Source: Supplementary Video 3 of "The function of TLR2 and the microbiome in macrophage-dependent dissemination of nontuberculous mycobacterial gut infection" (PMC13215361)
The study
The authors infect living, transparent zebrafish larvae with nontuberculous mycobacteria (Mycobacterium avium MAC 101 or M. marinum Mma20) through the gut, either by immersion in bacteria or by robotic injection into the gut lumen. They test what the receptor TLR2 and the microbiome do in the infection and in macrophage behaviour, in larvae up to about 5 days old.

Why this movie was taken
It accompanies the still images used to score macrophages and bacteria in infected larvae. Macrophages are cyan (EGFP from the mpeg1 promoter in the paper's macrophage lines); bacteria are magenta (red fluorescent protein). The grey background appears to be transmitted light. It is a single confocal view. Scale bar 100 µm. Not stated for this movie: bacterial strain, tlr2 genotype, germ-free or colonised condition, infection route, body region, and time after infection. The paper's live imaging used 55 s intervals for 2 h, but it is not certain this applies here.

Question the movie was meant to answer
Where is the bacterial signal relative to the macrophages, and how do the positions of both change, if at all, over time?

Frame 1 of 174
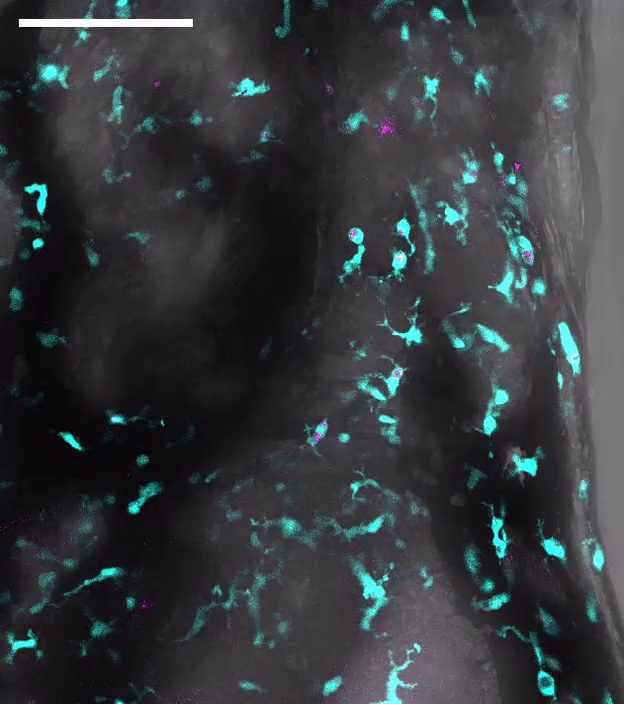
Macrophages here act as the larva's main early phagocytes: they crawl through tissue, probe it with actin-driven protrusions and engulf bacteria into phagosomes. Pathogenic mycobacteria can resist killing there, so a macrophage may destroy its cargo, shelter it or carry it elsewhere. TLR2, which senses mycobacterial lipoproteins, is one receptor that could influence uptake and migration; the movie can follow where cells and bacteria go, but with genotype unstated it cannot by itself assign a role to TLR2.

At the start, the mpeg1 reporter marks well over fifty macrophages, many of them near the body margin. Some are branched, as expected of cells surveying tissue, while others are elongated or rounded. Bacterial signal is sparse and mostly coincides with a minority of macrophages: one rounded cell surrounds a compact spot, and several neighbours carry similar spots, consistent with phagocytosed bacteria. A single view cannot exclude bacteria lying above or below the cell. A larger, diffuse bacterial patch lies beside a macrophage without clear overlap; it could be free bacteria or bacteria in an unlabelled or out-of-focus cell. The faintest specks may be noise. Most macrophages carry no detectable bacteria, and no large granuloma-like cluster is evident, so the infection looks scattered and light in this view.

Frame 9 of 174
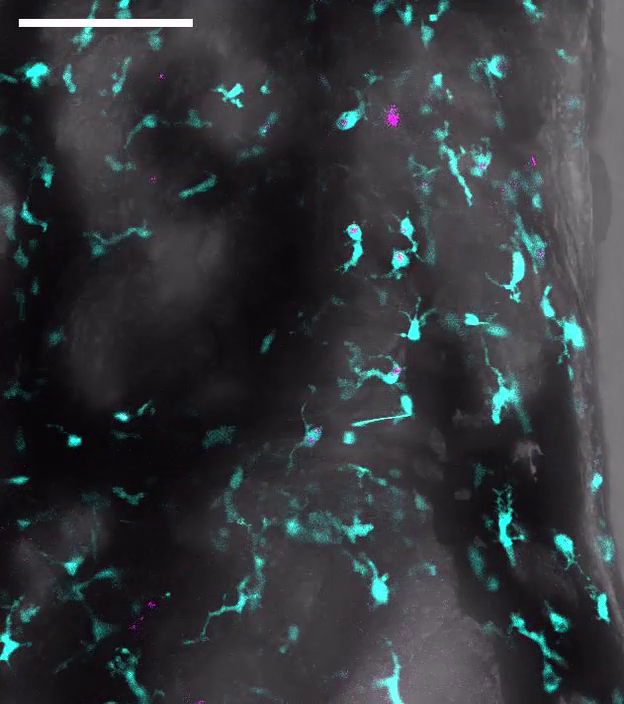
Macrophages are patrolling by continuous reshaping, while most detectable bacteria keep their places. One macrophage without visible bacteria progressively withdraws from a pale, unlabelled cell near the flank, and others extend or retract branches, as expected of actin-driven probing and migration. One cell repeatedly switches between compact, sheet-like and needle-straight outlines; it may be reshaping quickly or being displaced during scanning.

Several bacteria-bearing macrophages barely relocate, yet they are not inactive: one extends long processes around a body that still holds its bacteria. Their cargo stays with them, supporting internalisation. Some macrophages without detectable bacteria also stay put, so infection need not be what holds these cells. The rounded cell noted earlier now looks continuous with its elongated neighbour, so the two may be one cell.

The large bacterial patch looks brighter and more compact but remains separate from the adjacent macrophage. A small bacterial signal now appears within that macrophage; uptake is possible, but so is a focus change.

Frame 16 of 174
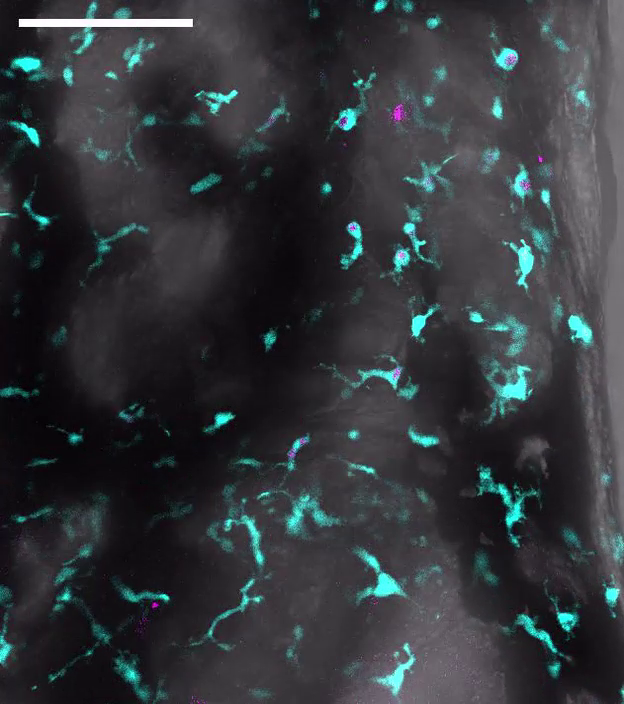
Macrophages are redirecting their protrusions more than travelling, consistent with local actin remodelling as they sample tissue. Near the flank, one cell replaces a long thin process with a broad, looped fan, while its neighbour builds thick side branches over successive frames. A third pulls an elongated body into a spread, triangular one. The former needle-shaped cell stays compact and then curves, so its straight form was transient.

Bacteria-bearing macrophages can also reshape: one narrows and shifts by roughly 10 µm with its bacteria moving along, which strengthens the case for internal cargo. Bacterial signal becomes clear in two rounded cells near the upper flank, but focus could explain this as well as uptake.

The large patch remains separate from its neighbouring macrophage, whose own bacterial signal persists. Elsewhere, a macrophage process now lies against a small, previously isolated bacterial spot; this could be early contact, but engulfment is not shown.

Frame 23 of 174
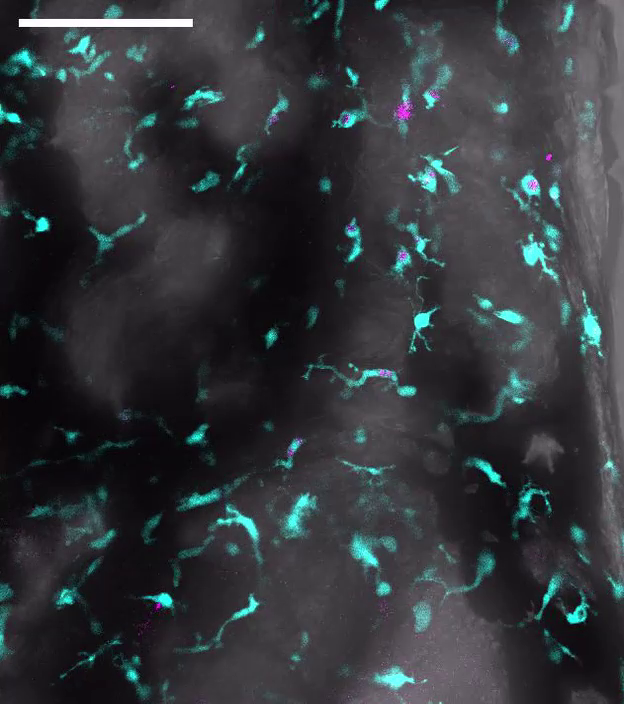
Macrophages are now changing neighbours and contacts, and one may be engaging the large bacterial patch. Near the flank, what looked like one branched macrophage resolves into two bodies joined by a thinning bridge that is no longer visible at the end. Two touching cells parting seems likelier than division, since no mitotic rounding is seen. One becomes spindle-shaped while the other curls fine processes around an unlabelled space. The fan-shaped macrophage above narrows into a long trailing or probing arm and dims, probably leaving focus.

Macrophage signal now flanks and partly overlaps the large patch, so it is no longer clearly separate; contact or early uptake is plausible, but overlap in depth is not excluded. The macrophage beside the small isolated spot has drawn into a compact body, yet the spot remains at its edge.

In a long, branched macrophage, bacteria shift several micrometres toward the middle of the cell, as expected of internal cargo. Flank cells and a lone bacterial spot move outward together by about 5 µm, indicating tissue drift rather than migration.

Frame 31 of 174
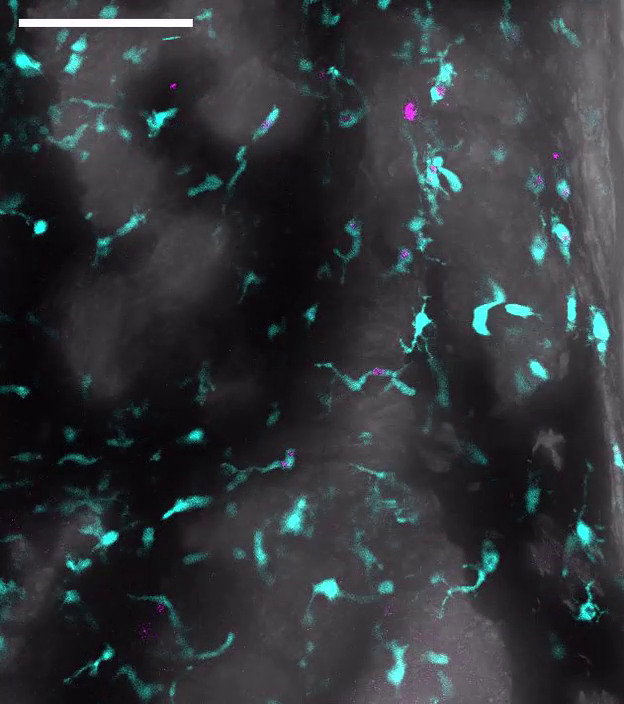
Macrophages are combining local probing with at least one fast relocation, while the bacteria mostly stay where they were. In the lower centre, a macrophage with no detectable bacteria swells into a compact, bright body and then travels roughly 30 µm within a few frames, probably switching from branched probing to amoeboid crawling.

The large bacterial patch becomes compact and stands clear of macrophage signal, so my suggested early uptake is not supported; the bacteria could be free or inside an unlabelled cell. The macrophage beside the small isolated spot stretches into a long arc, yet the spot stays put, so contact has not led to visible removal. In the long branched macrophage, bacteria remain in the body as its arms rearrange.

The flank cell that curled around an unlabelled space retracts those processes and dims, perhaps leaving focus. Macrophages on the pale rounded tissue nearby change outline almost every frame; tissue pulsation during scanning could explain this as well as crawling.

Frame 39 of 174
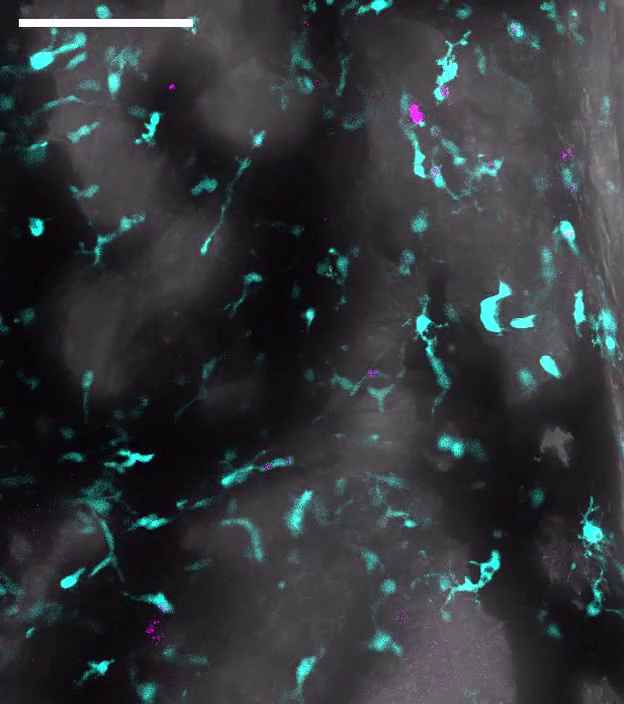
Macrophages now divide between sustained crawling and contact-making near bacteria. The fast lower-centre cell, with no detectable bacteria, travels about another 50 µm in a consistent direction, elongating and then spreading; this supports true migration, though its cue is unknown. Another seemingly bacteria-free macrophage appears to advance along a bacteria-bearing neighbour until the two look continuous, so which cell carries the bacteria becomes uncertain.

Beside the large bacterial patch, macrophages rearrange into a long arm that reaches it. The patch keeps its signal and elongates slightly, so renewed contact is likely but uptake is unproven. In the lower-left tissue, the arc beside the small isolated spot gathers into a compact body that now overlaps the spot, while speckled bacteria just beyond it sharpen outside the cell; uptake of the spot is possible, but so is stacking in depth. The long branched macrophage's bacteria stay put while its arms thin and drop away, weakening my case for internal cargo there.

The crescent-shaped macrophage on the pale tissue vanishes and returns almost unchanged, favouring tissue pulsation through the focal plane over crawling.

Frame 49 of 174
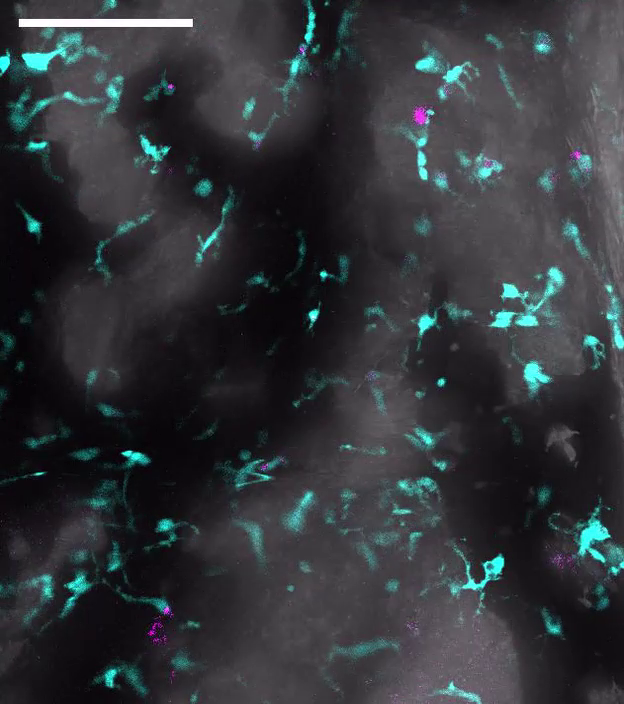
Macrophages keep redeploying around bacteria that hold their positions, so most new contacts come from macrophages moving. In the lower-left tissue, a macrophage stretches into a long process ending at the isolated spot beside the speckled cluster. It covers the spot at first, but by the end the spot shows again at its tip and the rest of the cluster remains outside, so the overlap was not lasting uptake. On the upper side of the tissue away from the flank, a macrophage reaches another lone spot only at the end, by arrival or focus change.

The arm reaching the large patch breaks into a row of beads, perhaps one macrophage squeezed through tight tissue or several in file, and the patch persists. A nearby bacteria-bearing macrophage retracts its branches and becomes compact with its bacteria still inside its outline, favouring internal cargo.

Below a star-shaped macrophage, another shortens, rounds and shrinks to a small sphere; retraction, loss of focus or death could explain this. Macrophages on the pale tissue show abrupt, flat-cut outlines, further supporting movement during scanning.

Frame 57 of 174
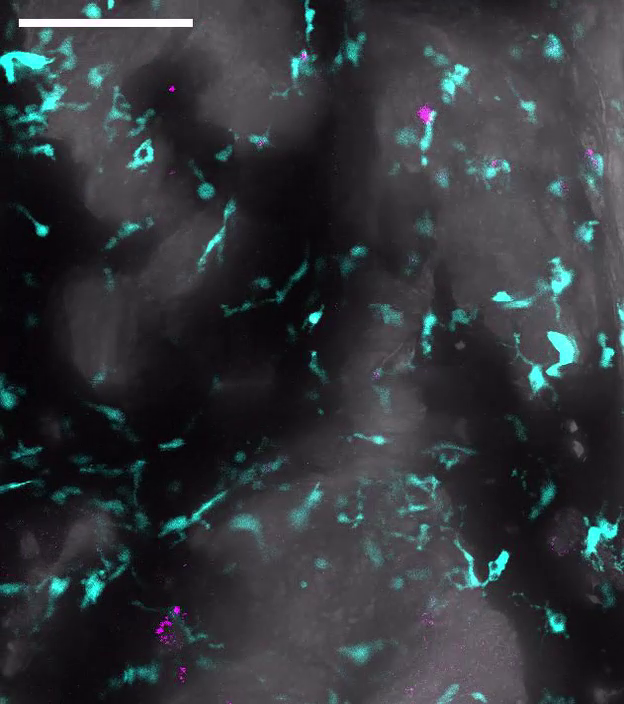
Macrophages keep making and breaking contact with bacteria that stay put. The macrophage that had reached the upper lone spot moves off while the spot remains, so that encounter brought no visible clearance. At the speckled cluster, the long process thins and leaves only faint macrophage signal running through it; the cluster persists, shifting about 5 µm with neighbouring bacterial signal, as tissue drift would produce.

At the large patch, the beads merge into one continuous body pressed against its edge, which favours a single constricted macrophage over several in file. Contact is now close, but most of the patch stays outside.

Away from detectable bacteria, a branched macrophage curls into a ring around an unlabelled space roughly 8 µm across, perhaps a large vacuole or engulfed cell. Lower down, a macrophage appears to extend toward a bacteria-bearing neighbour, then partly shortens.

The small sphere below the star-shaped cell shrinks to a speck and is gone two frames later, so its fate is unresolved. On the pale tissue, shapes still jump between frames, consistent with tissue movement during scanning.

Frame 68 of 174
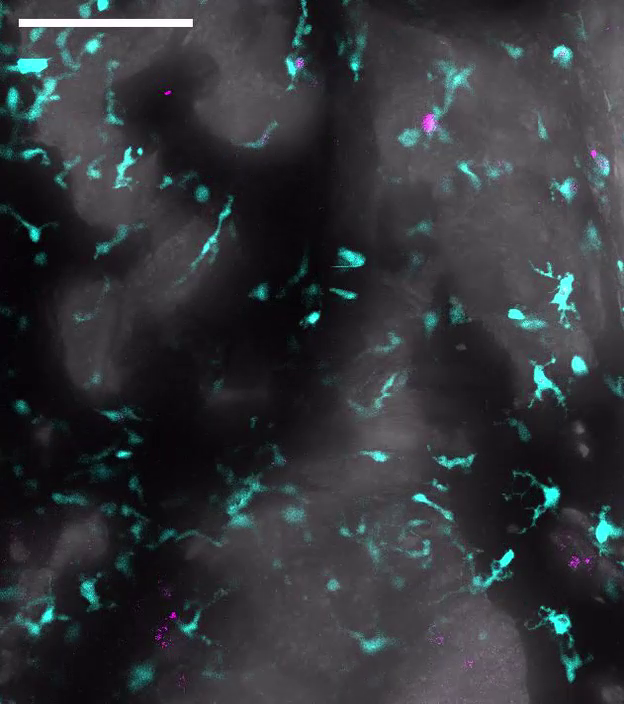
Macrophages are building search arbors more than they are relocating, and bacteria still largely hold their places. Near the lower flank, a spindle-shaped macrophage with no detectable bacteria steadily grows one side into a fan of fine, branching processes while its body moves little. This is probably actin-driven probing, and its gradual build-up argues against a focus artefact. The macrophage that had curled into a ring opens into an irregular branched cell, so the ring was more likely reversible self-wrapping than a lasting vacuole or engulfed cell.

At the large bacterial patch, the macrophage body pressed beneath it fades, while another above extends an arm down to it. The patch persists, so one contact has replaced another without visible clearance. At the speckled cluster, a macrophage brightens and spreads arms at its edge, yet most bacteria remain outside.

Bacterial spots also sharpen inside a pale, rounded structure beside a bright flank macrophage. They lie outside its signal, and because the structure sharpens too, a focus change is likelier than bacterial arrival.

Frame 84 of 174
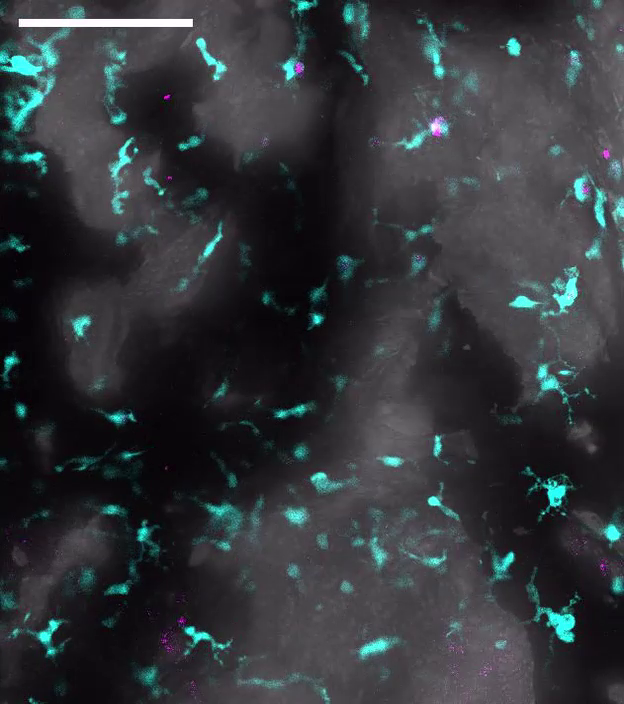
Two macrophages converge on the large bacterial patch, and contact now looks like engulfment. An arm from the cell above touches the patch first, while a second macrophage beside it sends its own process to the patch. Midway through the interval macrophage signal covers nearly all of it and stays there to the end; by then the arm from above has withdrawn, so the covering signal is continuous with the cell beside. This sustained overlap is the strongest evidence for uptake so far, although stacking in depth is still possible. The bacterial signal persists, so killing is not shown.

Elsewhere, macrophages mainly remodel. The fan-bearing cell near the lower flank withdraws its one-sided arbor and ends with short arms all around a nearly stationary body, suggesting it has lost directional bias rather than committed to crawling that way. Higher up, on the pulsing pale tissue, a compact macrophage and its branched neighbour seem joined by a sheet-like ring that flickers on and off between frames, so tissue movement through the focal plane is likelier than a built structure. Another bends from a horizontal body into a hook, then an upright rod beside a faint unlabelled structure, perhaps following its surface.

The speckled cluster remains mostly outside its neighbour, which extends away from it, and the upper lone spot stays unattended.

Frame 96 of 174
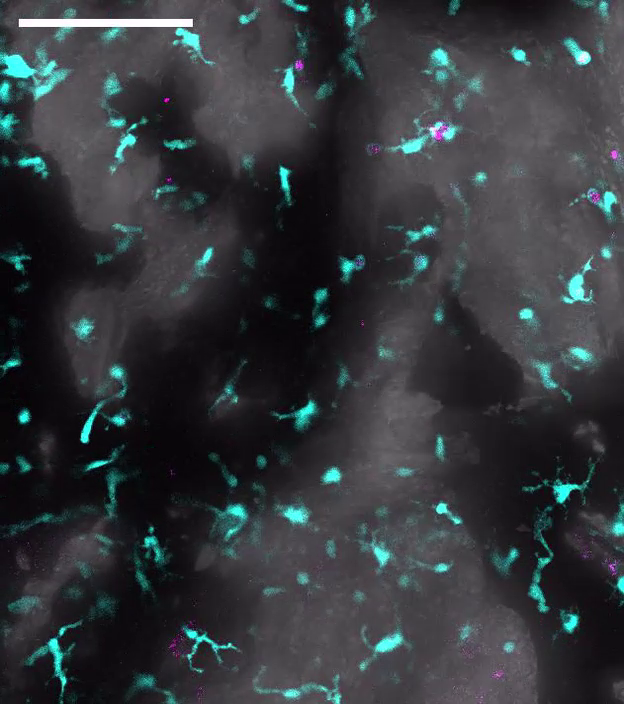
Macrophages are switching between contact, crawling and long-range probing, and contact with bacteria does not always hold them there. At the large patch, macrophage signal still covers most of the bacteria, although by the end some show again between flanking lobes. Engulfment therefore remains possible, with close wrapping or stacking in depth as alternatives. Beside a smaller compact patch, in contrast, a macrophage stretches into a spindle and slides away, leaving the bacteria behind.

On the side away from the flank, below another pale structure, a macrophage appears as a compact hook, probably entering focus, then steadily advances a bulbous front by about 20 µm while trailing a thin, bent body. That polarity suggests directed crawling, perhaps through a narrow space, with no obvious bacterial target.

Near the lower flank, the star-shaped cell swaps many short arms for fewer, longer ones. Below it, what seemed one macrophage resolves into a small body and a separate, roughly 60 µm chain-like process, so two cells may have overlapped. The speckled cluster persists outside its branching neighbour.

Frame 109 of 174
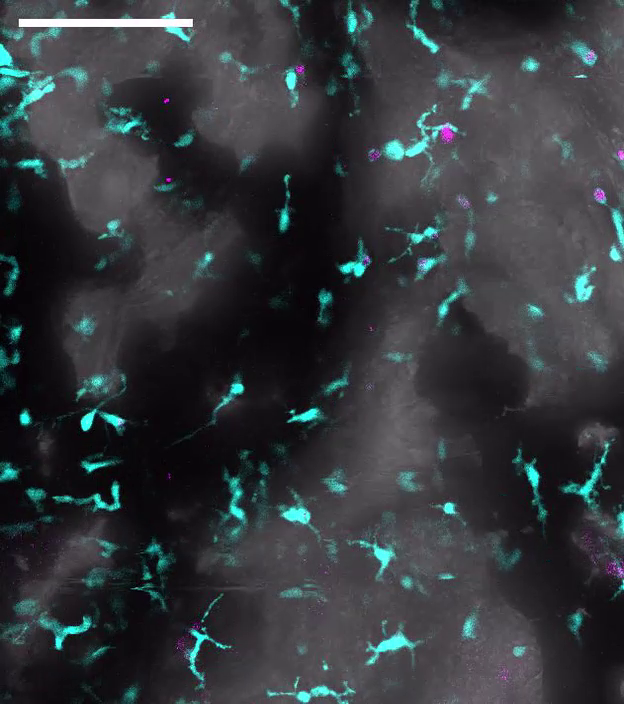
Macrophages are converting probing shapes into directed crawling, often without visible bacterial targets. The chain-like process near the lower flank gathers into a thick leading body with a thin tail and moves roughly 40 µm past the star-shaped cell, then stretches into a spindle. This supports my view that it was a separate macrophage, probably pulling in its rear by actomyosin contraction. The star-shaped cell becomes an elongated, branched body and shifts about 15 µm, with one arm reaching a pale, unlabelled structure.

At the large patch, macrophage signal draws back to a thin process along one edge, leaving a compact bacterial mass exposed; the earlier overlap was therefore not lasting engulfment of the whole patch. Near the upper flank, another macrophage lengthens away from a bacterial spot that stays put. At the speckled cluster, the neighbouring macrophage realigns and sends a long arm past the bacteria; some now overlap it, but uptake is unproven.

The hook-shaped macrophage's advance has stopped, its front drawing back about 10 µm, so its polarity was temporary.

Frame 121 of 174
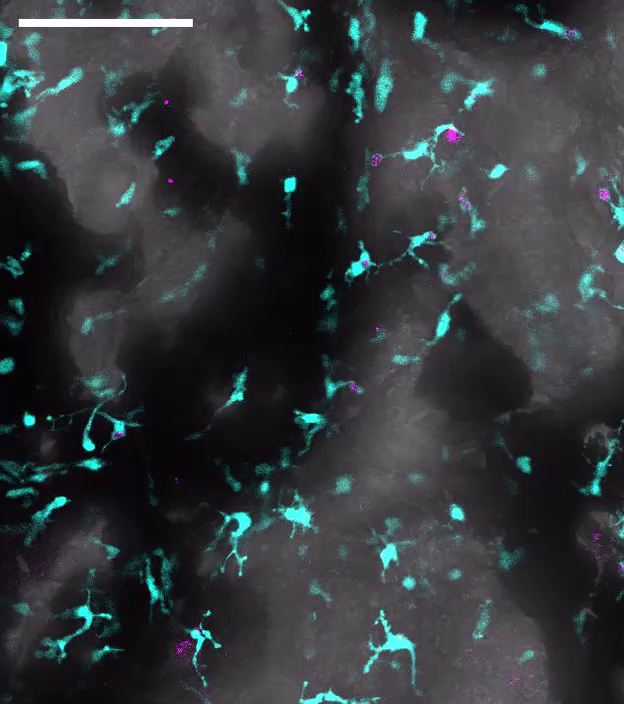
Macrophages keep rearranging around mostly stationary bacteria, but one bacterial spot now seems to move with a macrophage. Near the centre, a macrophage's thin arm ends at a spot that was faint at first; the spot then sharpens and shifts roughly 10 µm toward the cell body, while nearby bacteria drift slightly the opposite way. Tissue drift therefore explains this poorly. Capture and retraction, or cargo already inside the arm, is likelier, although focus probably contributes to the brightening.

At the large patch, a macrophage process still caps one edge without enclosing the mass. The rounded macrophage beside it appears to leave, elongating as it travels about 35 µm away, so proximity to bacteria does not hold it there. At the speckled cluster, the macrophage shortens its long arm and most bacteria remain outside.

The hook-shaped macrophage pushes its rounded front out again by about 10 µm late in the interval, on a thin, straight stalk, so its earlier retreat was a pause rather than reversed polarity. The star-shaped flank cell draws in its side arms and becomes an upright rod, still reaching the pale structure. A different star-shaped cell, at the bottom of the pale lower-central tissue, instead lengthens several arms around a nearly stationary body.

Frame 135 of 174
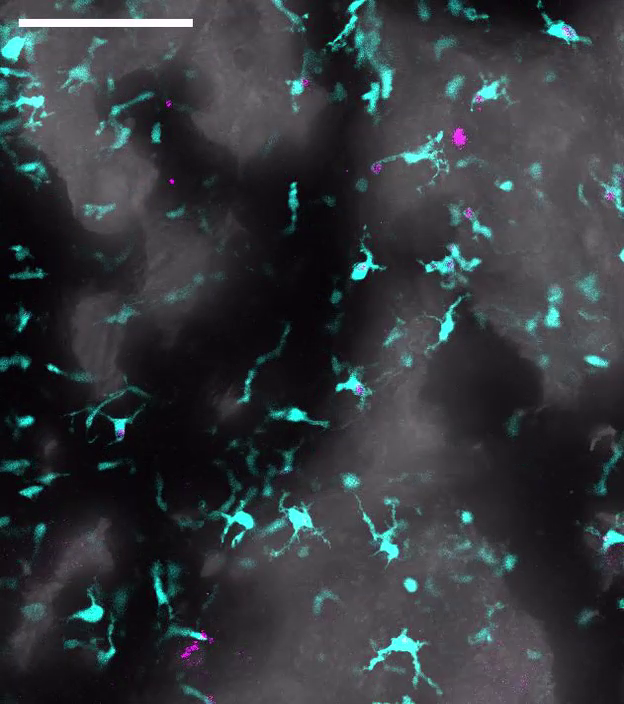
Macrophages are pulling back from the large bacterial mass, while smaller bacterial spots stay with them. The process capping the mass withdraws, leaving it exposed, so this contact too ends without visible clearance. The same macrophage still holds a small spot at the tip of its opposite arm, which neither shortens nor lengthens much. A second macrophage reaches down to touch this cell, then withdraws within a few frames.

Below, a bacteria-bearing macrophage drops its bridge to a neighbour and contracts toward a second bacteria-bearing cell. Its spot moves roughly 10 µm with it, favouring internal cargo. The two end as one star-shaped outline with two spots; close contact is likelier than fusion, though focus also sharpens the second cell.

At the speckled cluster, a shortened macrophage touches one edge, but most bacteria remain outside. On the pale lower-central tissue, another star-shaped cell sends out a thin arm over 30 µm long and keeps it, suggesting sustained probing without crawling.

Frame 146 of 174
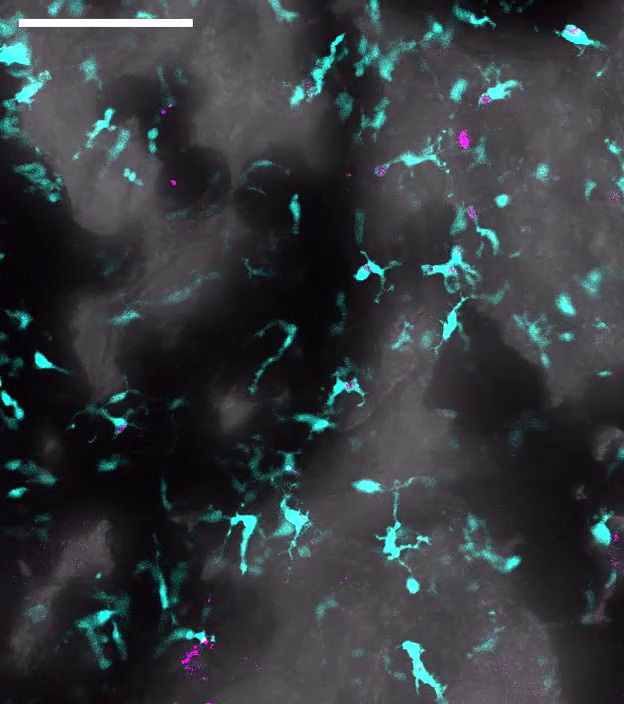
Macrophages are consolidating branched arms into fewer, thicker fronts, while the larger bacterial deposits remain uncleared. At the bottom of the view, a macrophage with no obvious bacteria pulls in one set of arms and gathers into an oblique rod along the other side. Another, at the edge of the pale lower-central tissue on the side away from the flank, sends down a thin process that thickens into a limb about 30 µm long as its body thins, probably as actin-driven extension draws cytoplasm forward.

The star-shaped cell on that tissue withdraws its long arm while a second, upright arm lengthens until it meets an elongating macrophage above; a shorter arm reaches a rounded cell below.

A central bacteria-bearing macrophage remodels into an arch. Its spot shifts about 5 µm with it, opposite to nearby drift, favouring internal cargo. The exposed large mass and the spot at the neighbouring macrophage's arm tip instead shift together by about 3 µm, consistent with tissue drift rather than retraction. At the speckled cluster, a macrophage still overlaps one edge, with most bacteria outside.

